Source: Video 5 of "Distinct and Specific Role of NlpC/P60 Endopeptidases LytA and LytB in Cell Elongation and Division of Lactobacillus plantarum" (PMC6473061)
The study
The authors remove or deplete four predicted cell-wall-cutting enzymes of the NlpC/P60 endopeptidase family (LytA, LytB, LytC, LytD), singly or in pairs, in the rod-shaped, non-sporulating bacterium L. plantarum, and examine growth, cell shape and the cell cycle.

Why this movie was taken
It is one of two time-lapse examples (labelled Cell 2) of strain TR0015, a stable lytB deletion mutant of strain NZ7100, the wild type of this study, which is filmed in a separate movie. Live bacteria grow on an agarose pad containing MRS medium at 30°C. The single panel is greyscale and appears to be phase contrast (100x objective): cells are dark with bright halos on a grey background; there is no fluorescent marker. No clock or scale bar is visible in the frames supplied; the frame interval and total duration are not stated. Many frames are repeats (about 57 distinct of 315).

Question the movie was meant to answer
How do individual cells lacking LytB grow and divide over successive generations?

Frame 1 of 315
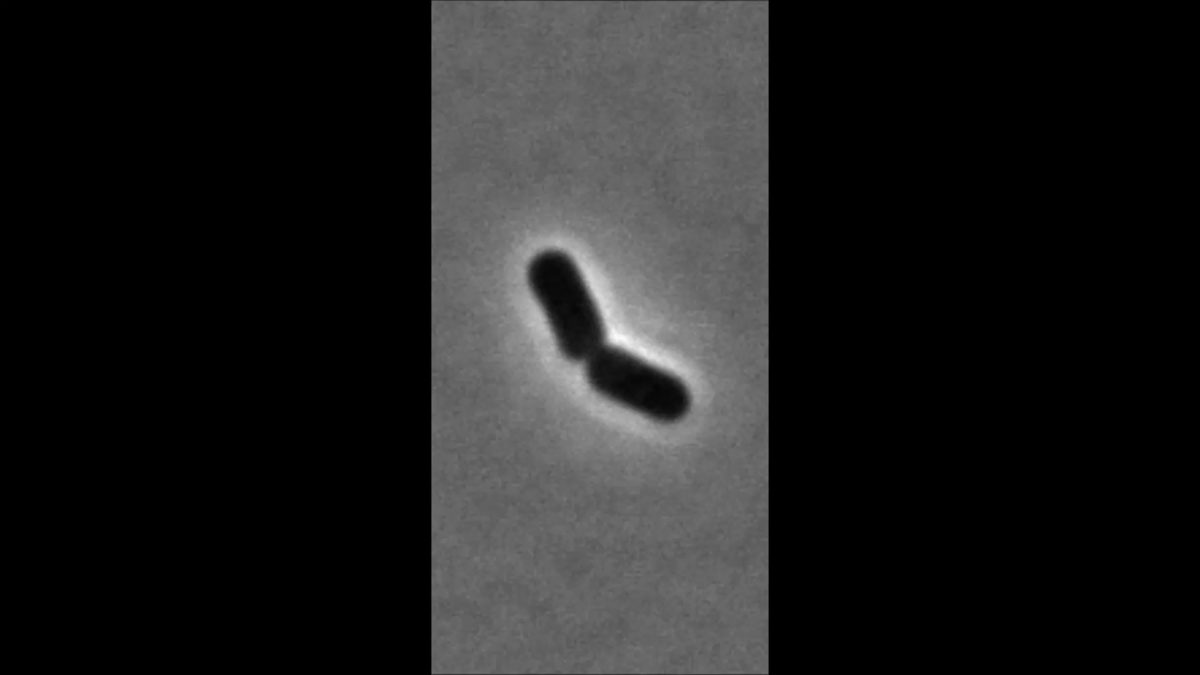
The system is the wall-bound growth and division cycle of *L. plantarum*. A thick peptidoglycan layer holds turgor and sets the rod shape, so the cell can lengthen only by inserting new wall while hydrolases cut old bonds. To divide, it builds a septum across midcell, and hydrolases then split that shared wall into two new poles. NlpC/P60 endopeptidases such as LytB cut the peptide stems of the mesh. In this species LytA is known to maintain rod shape and septum placement, while the glucosaminidase Acm2 does most of the final daughter separation (PMC3533731). This strain lacks LytB, so the movie asks which steps falter over generations while LytA, LytC, LytD and Acm2 remain.

The founders are two rods joined end to end, most likely sisters from a recent division. Each has straight sides, fairly even width and a rounded free pole, so rod shape is evidently maintained at this point without LytB. Neither shows a clear midcell constriction. The pair bends by about 40° at the junction, with a notch on the outer side of the bend, which suggests the septal wall has split there while the inner side still acts as a hinge. Such linked pairs also occur in normal lactobacilli, so this frame alone cannot reveal a separation defect. Both cells are uniformly phase-dark, consistent with intact, dense cytoplasm.

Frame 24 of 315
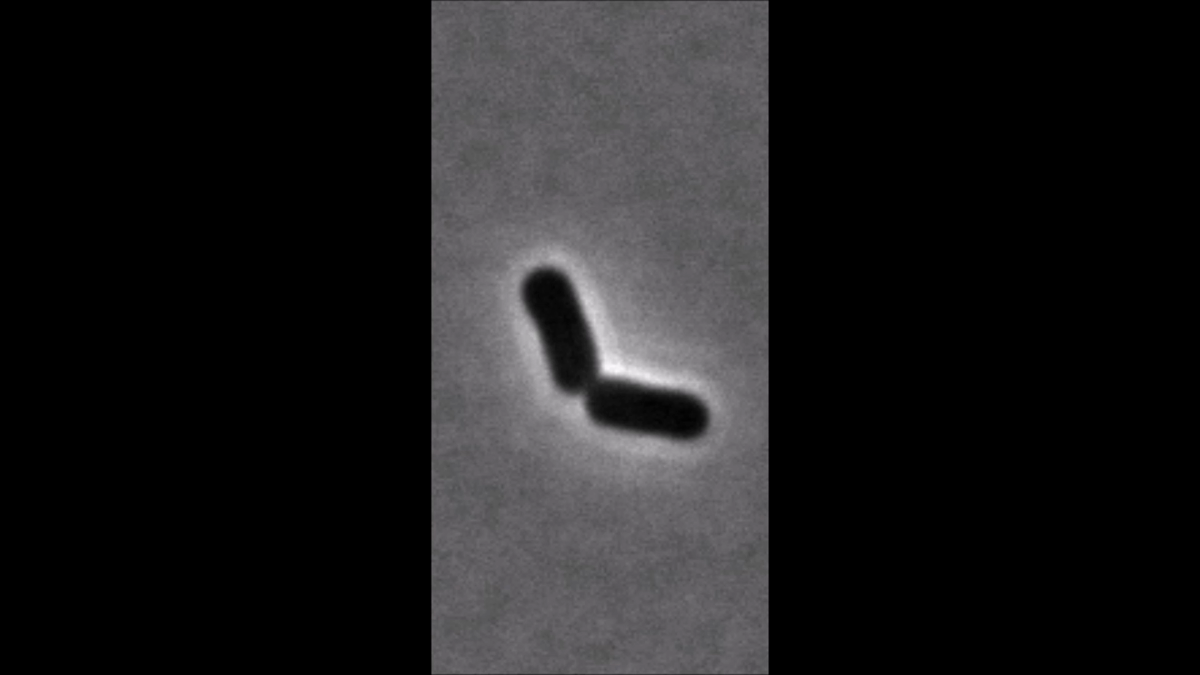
Both sisters are elongating without LytB. Each rod lengthens by roughly an eighth while its width stays about the same, so turgor-driven expansion is being matched by new wall along the cylinder. The remaining hydrolases, perhaps including other NlpC/P60 enzymes, must be cutting enough old bonds to let that wall stretch. Neither cell yet shows a convincing midcell constriction, which fits the elongation phase, although phase contrast would miss a thin septum.

The joint between them folds steadily further over successive images, from about 40° to nearly 60°, with the cells still touching at the inner corner. This supports the hinge reading: the outer edge of the old septum has probably opened while a strip of wall holds on the inner side. Growth against the agarose could add to the folding, as pushing poles meet friction. In other rod-shaped Firmicutes such as *Listeria*, daughters part gradually and evenly around the rim, and hinged pairs are best known from the rapid snapping of actinobacteria and some cocci (PMC4999543). A slow hinge is therefore worth watching, but one joint is not yet evidence of a LytB defect.

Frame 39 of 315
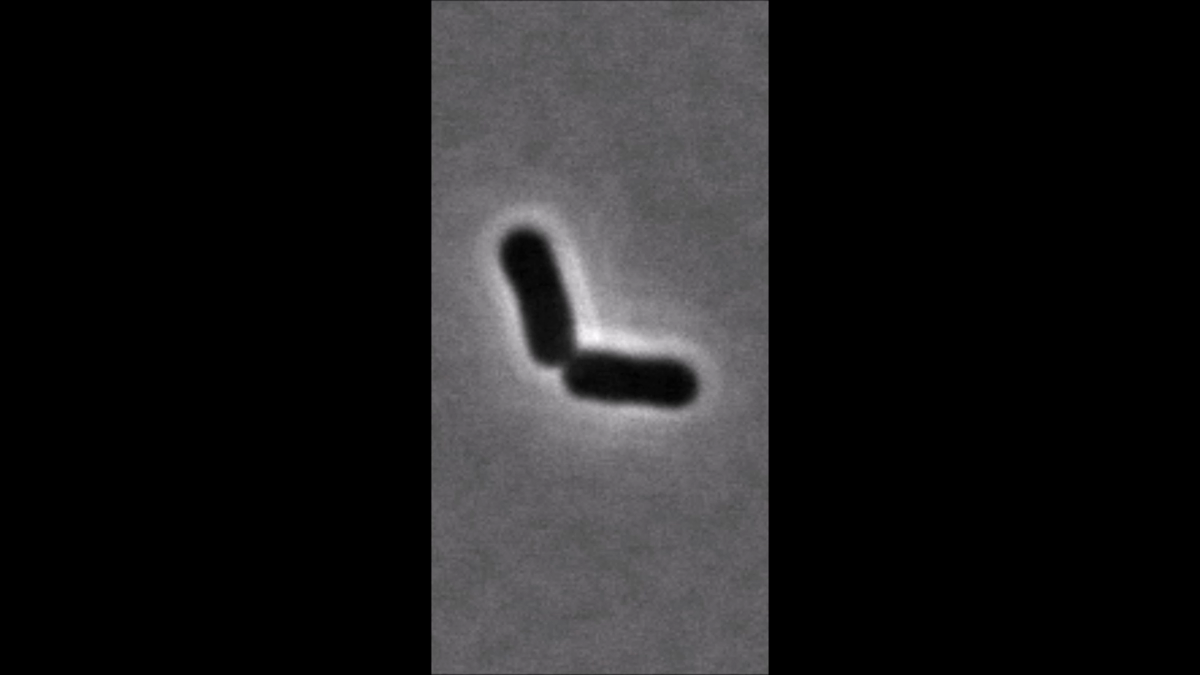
Both sisters keep elongating, and the cell on the lower side of the joint is now probably entering division. Each rod gains a little under a tenth in length at nearly constant width, so side-wall synthesis and the bond cutting it needs continue without LytB.

In that lower cell, both flanks now dip slightly near midcell, where they were almost straight before. This is what an early division site would look like: the FtsZ-guided machinery would be building wall inward, and hydrolases would start splitting the outer edge of the new septum. The waist is shallow, so it needs to deepen to be convincing. The other sister shows only a slight bend in its flank, which is not clear evidence of constriction.

The old joint folds only a little further and still holds at its inner corner. The sisters may therefore begin a new division before finishing the last separation. In the separate wild-type movie, the one pair filmed slid past each other shortly before its next waists became clear, but single pairs cannot show whether this overlap comes from losing LytB.

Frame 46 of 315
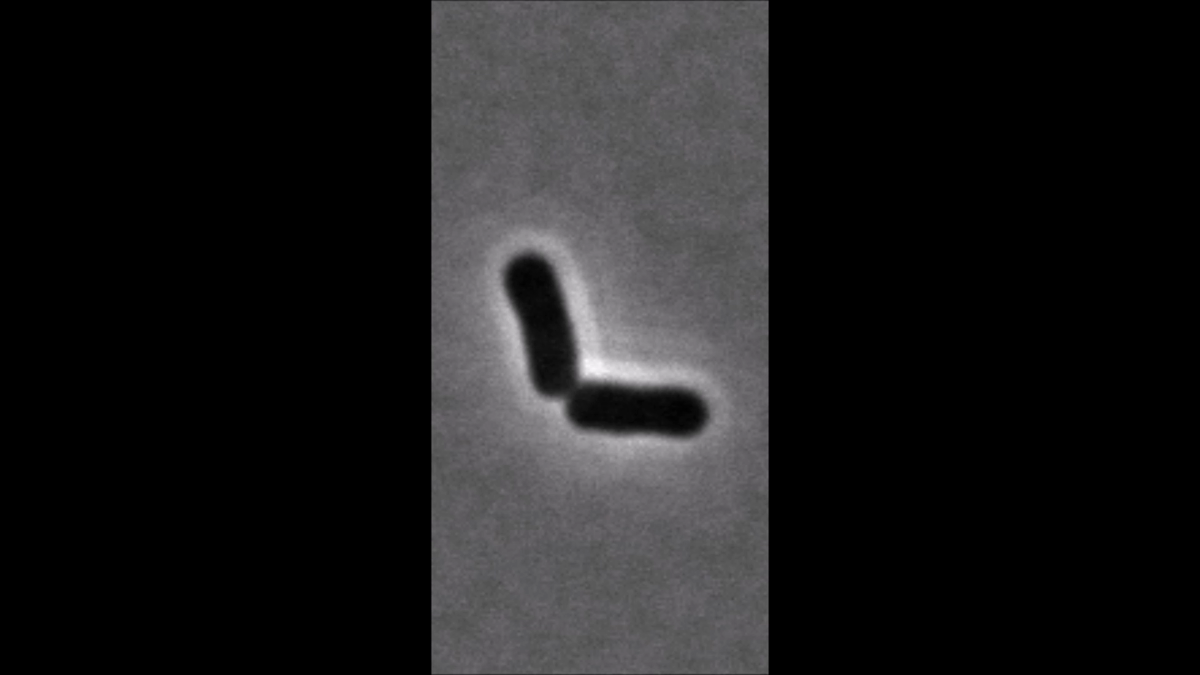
Both sisters are still elongating without LytB, by only a few percent over this short interval and with no obvious change in width. Side-wall insertion and the bond cutting that accompanies it are therefore continuing steadily.

The lower cell keeps its shallow waist near midcell, with slight dips on both flanks. Its persistence in the same place makes an early division site somewhat more likely than a chance irregularity. The waist has not clearly deepened, however, so septal wall may be forming inside before hydrolases split its outer edge; phase contrast cannot show that directly. The other sister remains gently curved, with an indentation on one flank only, so it gives no firm sign of constriction.

The old joint closes by a few degrees at most and the poles still touch at the inner corner. Any remaining wall link is probably yielding slowly, although simple adhesion between the poles could look the same.

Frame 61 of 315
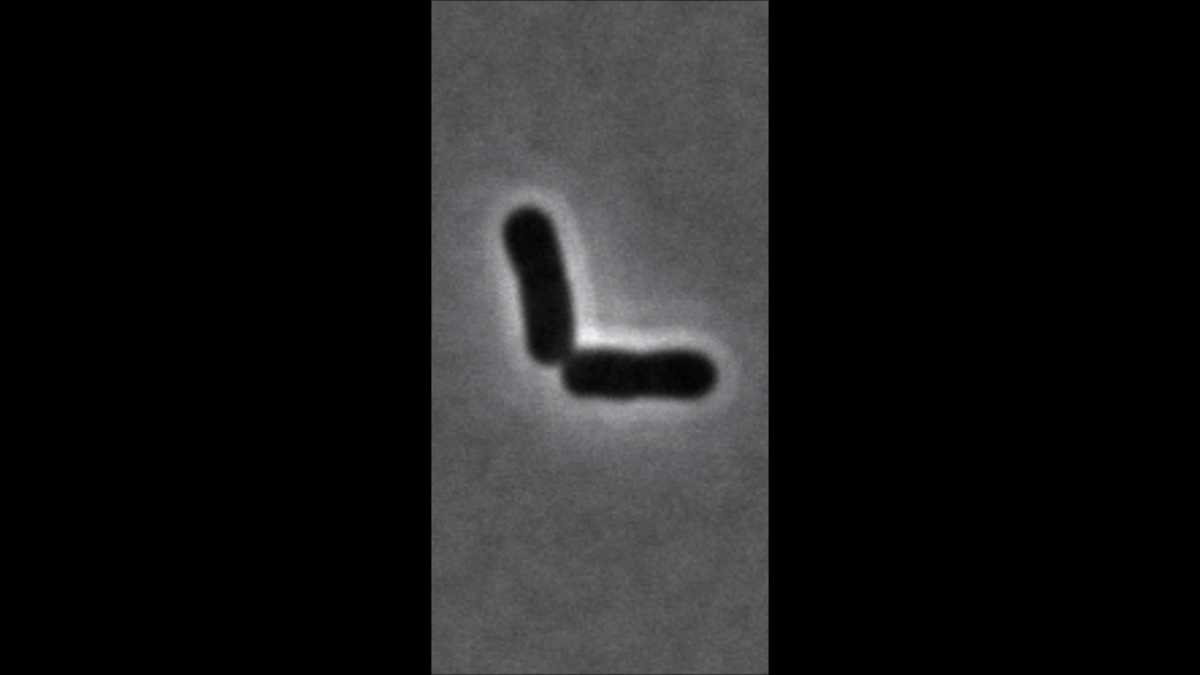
The lower sister is now committing to division while both rods continue to elongate. Its shallow waist has deepened on both flanks and lies close to midcell, outlining two daughter halves of similar length. This strengthens the earlier reading of a division site. FtsZ-guided synthesis is probably building septal wall there, while hydrolases begin to open its outer rim, so starting constriction does not require LytB in this cell. How far the septum has closed inside remains hidden in phase contrast.

Each sister has gained nearly another tenth in length without obvious widening, so side-wall growth continues as constriction begins. The upper sister's indentation is still clearer on one flank than the other; it may be an early division site lagging behind its sister's, or just curvature.

The old joint has barely folded further and the poles still touch. The lower cell is thus starting its next division before visibly parting from its sister, though this overlap alone does not show a separation defect.

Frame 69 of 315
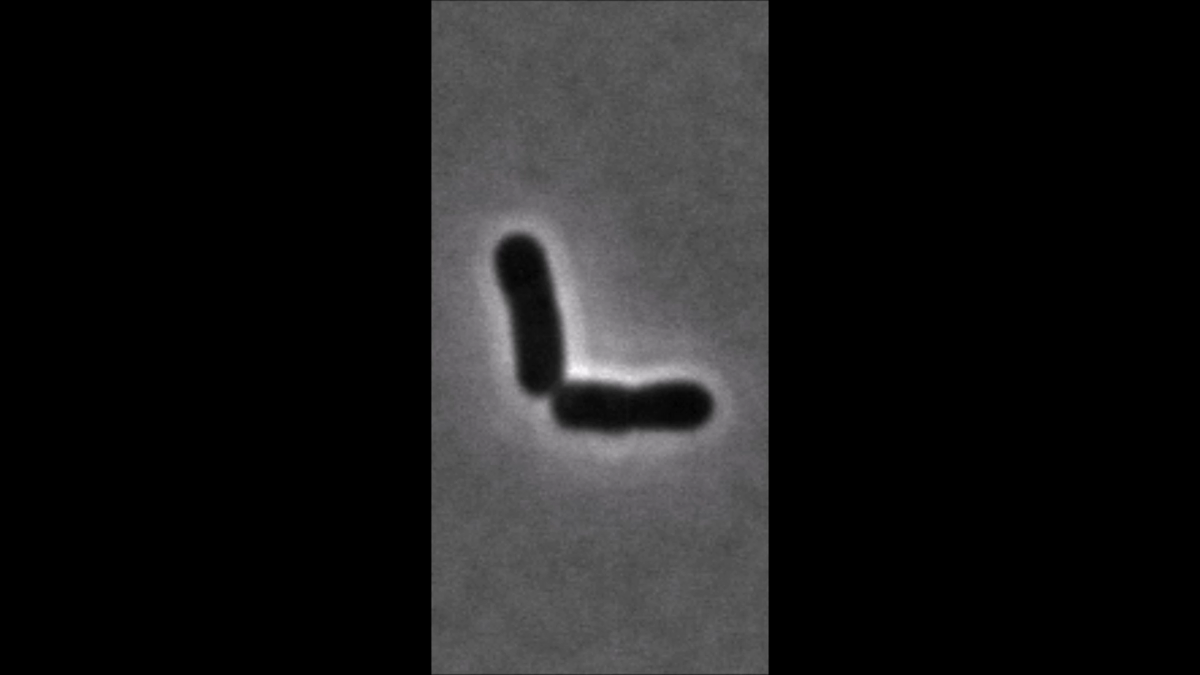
The lower sister is carrying its division forward. Its midcell waist now cuts in more sharply, most clearly on the flank facing the inside of the bend, with a smaller notch opposite. Its two halves have also begun to fold by several degrees toward that inner side, so the sharper notch there is probably partly early folding rather than a sign that hydrolases are ahead on that flank. The dark cytoplasm still looks continuous across the waist, but a thin septum would not show in phase contrast, so the two halves could already be partitioned. Remaining hydrolases are probably opening the septum's outer rim. An uneven start may be how hinged joints like the older one begin, though this is a guess from one cell.

The lower sister lengthens by only a few percent and the upper by slightly less, too little to call a difference in growth rate. The upper sister still lacks a matching dip on its second flank, so its division remains unconfirmed. The old joint keeps nearly the same angle and contact, so its earlier folding has essentially paused while the new division advances.

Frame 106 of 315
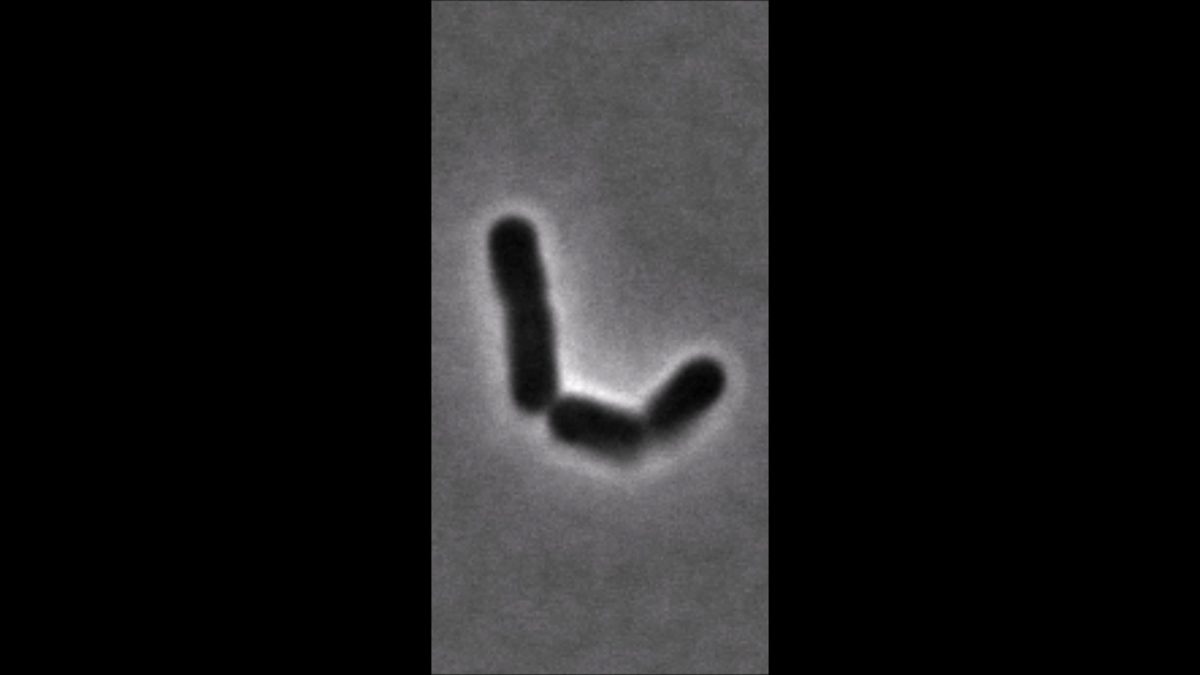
The lower sister has probably completed its septum and is now separating into two daughters without LytB. Its waist turns into a joint: the outer half swings toward the inside of the bend, slowly at first and then faster, reaching roughly 60 degrees, and a faint pale line parts two similar-sized rods. The daughters still meet at the inner corner, so wall on the outer flank has probably yielded first. The blur at the outer edge, likely from tilt out of focus, hides the gap.

The older joint opens somewhat as the inner daughter rotates about it, so it is a flexible contact, yet it has not parted. Three cells therefore stay linked or touching.

The upper sister is nearly a fifth longer at similar width and now dips near midcell on both flanks, making a lagging division site more convincing.

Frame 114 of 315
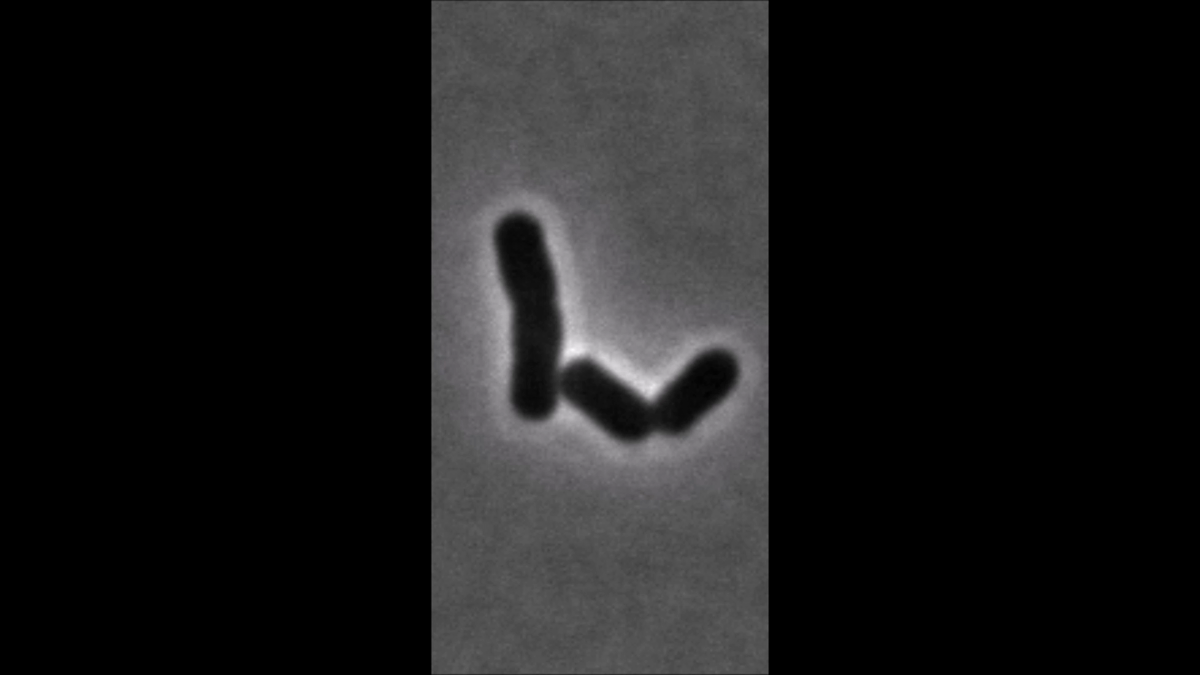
The oldest joint has probably given way, so the founding sisters may finally be separated without LytB. In a single step between images, the inner daughter swings round and its pole shifts up along the upper sister's flank, leaving the upper sister's rounded pole exposed below. A thin pale line now runs along much of the contact. Hydrolases had presumably thinned the remaining wall strip until growth stress against the agarose broke it, though a stretched tether or adhesion could still hold them close.

The same swing folds the newer joint to nearly a right angle. Its outer edge, now in focus, is a clear notch between two rounded poles, which supports the earlier reading that the outer wall split first; the daughters still meet toward the inner side.

The upper sister is about 5% longer and bends slightly at its two-sided waist. Its division site is now convincing, but it has not visibly split, so it lags behind its sister.

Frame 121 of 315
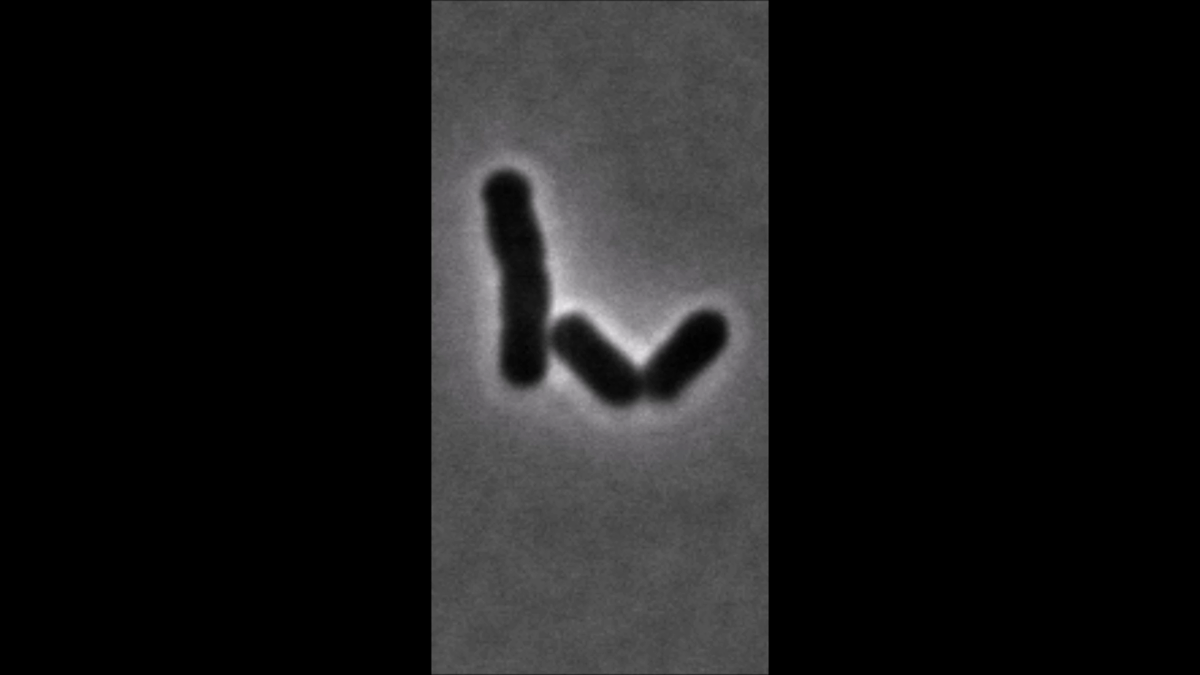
The newest division is moving further toward separation without LytB. The two daughters of the lower cell fold several degrees more, to about a right angle, and their outer notch deepens while a faint paler band marks the contact between two rounded poles. Remaining hydrolases are probably still splitting the septal wall from the outer side inward, leaving a narrowing link near the inner corner.

The inner daughter's pole also sits farther up the upper sister's flank, beyond that sister's own rounded end. This supports loss of the rigid septal connection between the founders, although a flexible tether or simple adhesion could still hold them together, and the upper sister's growth may contribute to the offset.

The upper sister gains about another 5% in length at similar width, so elongation continues. It keeps its bend and shallow waist near midcell, which have not clearly deepened, so any septum there is probably still closing or not yet being split. A faint second dip now appears about one cell-width from its free pole. It is too shallow to call a division site yet, but it lies far from midcell.

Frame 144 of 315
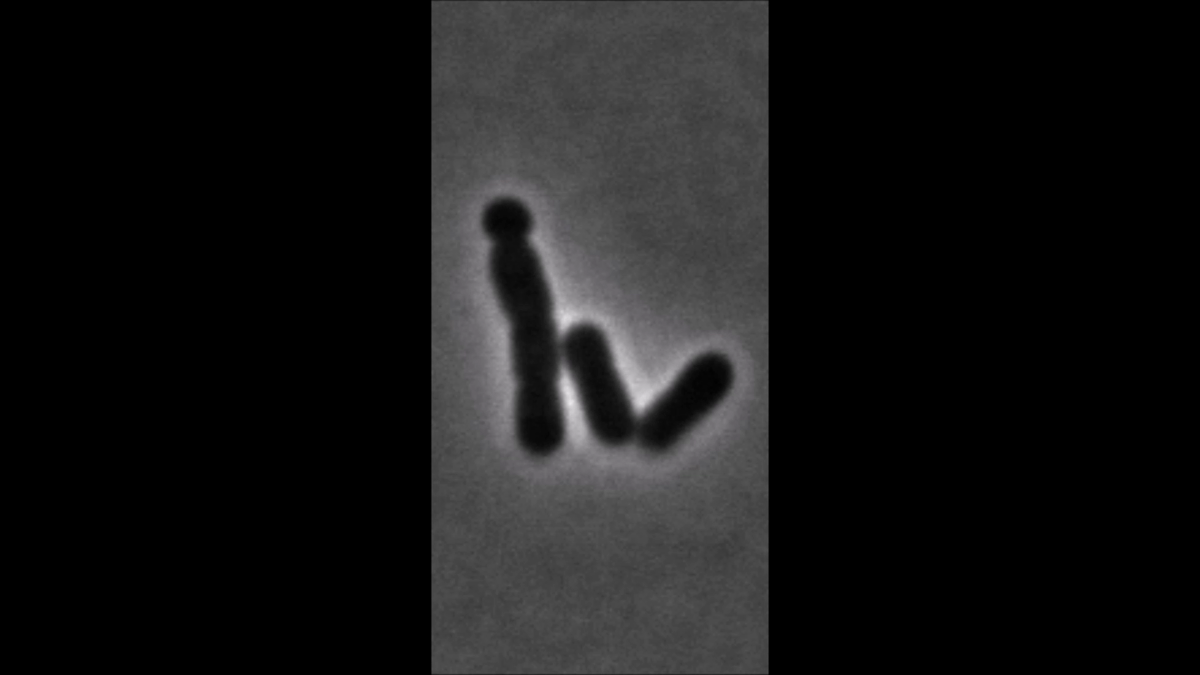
The upper founder is now making a sharp constriction close to its free pole, so without LytB its divisions are no longer all near midcell. The faint shoulder there deepens on both flanks until it marks off a nearly round end about one cell-width long, while the whole cell lengthens by about a fifth. The midcell waist remains comparatively shallow and bent, and another weak dip appears toward the opposite pole.

The cell is probably septating off-centre, which could give a minicell. LytB loss might disturb septum placement, but in an earlier survey misplaced septa followed loss of LytA, and lytB mutants showed no visible structural defect (PMC3533731). Wall cutting could simply be faster at this site, and a local wall defect is also possible. Whether the end holds DNA or is sealed is unknown.

The lower daughters grow normally in shape and fold until only about 65 degrees separate them, mostly through the inner one's rotation, but still touch. That inner cell's pole slides along the founder's flank, further supporting loss of their septal link.

